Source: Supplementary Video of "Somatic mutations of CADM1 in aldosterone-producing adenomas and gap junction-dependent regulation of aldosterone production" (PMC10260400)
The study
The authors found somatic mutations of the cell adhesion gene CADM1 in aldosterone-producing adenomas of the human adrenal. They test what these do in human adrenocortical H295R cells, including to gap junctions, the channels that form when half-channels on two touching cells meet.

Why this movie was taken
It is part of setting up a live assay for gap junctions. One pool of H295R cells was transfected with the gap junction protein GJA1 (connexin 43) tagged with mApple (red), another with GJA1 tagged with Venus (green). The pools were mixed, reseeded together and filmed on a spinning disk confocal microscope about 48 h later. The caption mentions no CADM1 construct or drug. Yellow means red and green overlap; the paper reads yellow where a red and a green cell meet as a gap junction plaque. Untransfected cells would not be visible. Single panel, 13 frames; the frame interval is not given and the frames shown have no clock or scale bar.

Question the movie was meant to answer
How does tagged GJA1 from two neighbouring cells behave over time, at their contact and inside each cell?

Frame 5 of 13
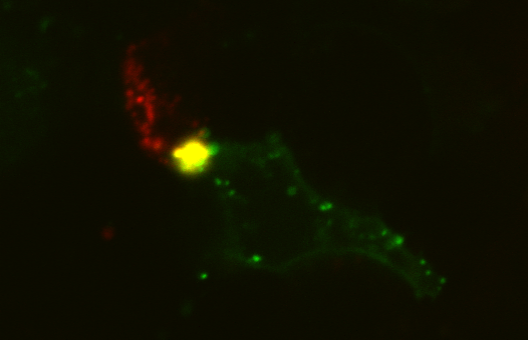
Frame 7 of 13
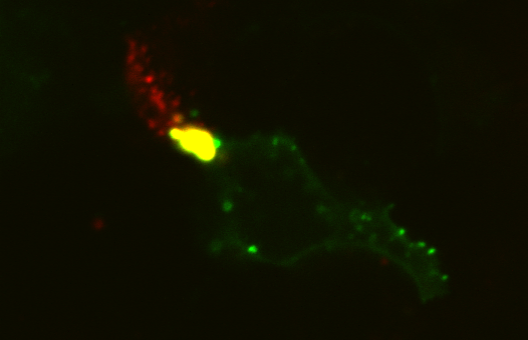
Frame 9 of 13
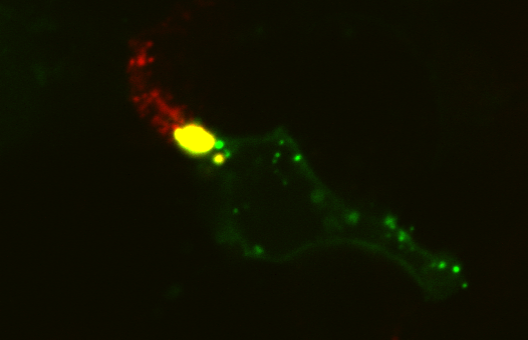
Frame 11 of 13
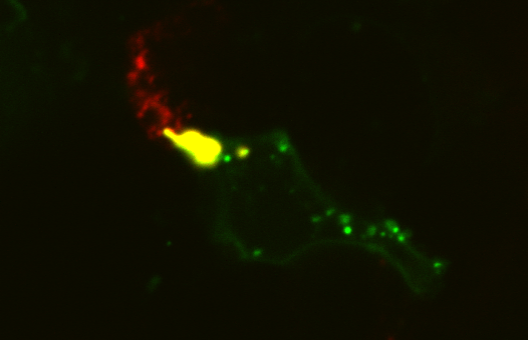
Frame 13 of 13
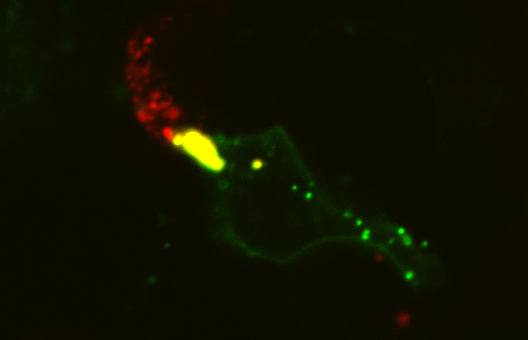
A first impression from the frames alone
The Venus cell appears to take up a piece of shared junction with both cells' GJA1 together. Seen: the plaque tapers to a dual-tagged tip at frame 8. A compact body carrying mApple and Venus sits beside that end at frame 9. It lies inside the Venus cell's outline by frame 11 and deeper by frame 13, still with both tags. Known: docked half-channels rarely separate, so a cell removing junction engulfs both membranes as an annular junction. Inference: the Venus cell now holds mApple-GJA1 made by its neighbour. This is the clearest transfer event in the movie. The pinch falls between frames, and a body entering focus or an out-of-plane tether remains possible.

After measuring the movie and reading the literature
One cell swallows a shared junction piece
In one pair of adrenal cells, a small body carrying both cells' connexin appears beside their shared junction and moves into the outline of the green cell, which is exactly what the paper's Figure 4c marks with arrows as formation of an annular gap junction.

What could not be tested comes first. The movie has one plane, no membrane marker, and a plaque saturated in both channels, so position in depth, a double membrane, loss of plaque signal and molecular mechanism are all untested. The count is one event in one cell pair in one movie.

Gap junction channels are built from half-channels on two cells. Cells remove junction by engulfing both membranes, leaving a vesicle called an annular gap junction in one of the two cells (established). The first reader proposed that the Venus cell takes such a piece, carrying its neighbour's mApple-GJA1.

The observation holds. A compact dual-colour body lies beside the Venus end of the plaque at frame 9, sits over the cell's rim at frame 10, and is clearly within the outline in frames 11-13. It moves 39 pixels, while the cell drifts by at most 4.6 pixels per axis. Single-tag puncta show almost no signal in the other channel, so the double label is real. From frame 10 no neck is visible in the plane.

Two measurements weaken the account. A separate, dim dual-colour patch already lies at the same end in frame 7, so separation may have begun earlier and out of focus instead of at the frame 8 tip. And although Gaussian fits suggest steady red signal with changing focus, a plain aperture sum halves at frame 10; constancy is not shown. I put uptake into the Venus cell as an annular junction at about 85%, and separation specifically between frames 8 and 9 at about 60%. A body above or below the cell, or tethered out of plane, keeps about 10%.

The finding is not new. The movie's caption and the text describe plaque internalisation and an annular junction in one of the two cells with protein from both. Figure 4c prints this movie and its red arrows mark this body at 40 and 50 minutes, matching frames 9 and 11. Supplementary Fig. 3f uses such bodies as a record of past contact. Live Cx43-GFP imaging in another human adrenocortical line shows the same process (PMC6337258).

Two minor extras: the 20 min panel looks like frame 7, so time stamps and frame numbers are not evenly spaced; and dim dual-colour spots on the mApple side hint at uptake by both cells, but none could be tracked. This is a sound re-detection of the paper's intended result; nothing is left as new.

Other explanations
Mutually exclusive with the 85%. 1. Body above or below the Venus cell, or still tethered out of plane, about 10%. For: strong focus swings and halved aperture signal at frame 10. Against: clearly inside the outline in 3 of 5 frames and no in-plane neck in 4 of 4; no z data decide it. 2. Extracellular vesicle, non-junction membrane or an unrelated dual-tag body entering focus, about 4%. For: dim dual patches precede it. Against: it starts at the dual-tagged plaque end with both tags. 3. Crosstalk or display artefact, about 1%. Against: single-colour puncta show almost none.

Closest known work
PMC10260400 (opened): same movie, same reading; only tracking and controls are added here. Nearest other paper, PMC6337258 (opened): live Cx43-GFP in SW-13 human adrenocortical tumour cells shows release of annular junctions from plaque portions or whole plaques into one of two contacting cells; differs in line and single tag. PMC4896261 (opened): review of invagination, budding, scission and inward movement. PMC4925680 (opened): adrenocortical review. PMC10399049 (opened): donor and acceptor roles of actin in Sertoli cells. Left as new: nothing.

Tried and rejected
Crosstalk (rejected). Cell drift (at most 4.6 px per axis against 39 px). In-plane tether (not seen in frames 10-13). Repeated frames (each differs from the one before by 1.3-1.8 grey levels). Constant integrated signal as proof of one object: withdrawn, since the aperture sum halves at frame 10. Frame 8 tip as sole precursor: withdrawn, since a separate dim patch exists at frame 7. Jump in total red at frame 11 (421,099 to 638,997): mostly background rounding; with mean background and a threshold it is 441,756 to 487,099. No flux claim is made.

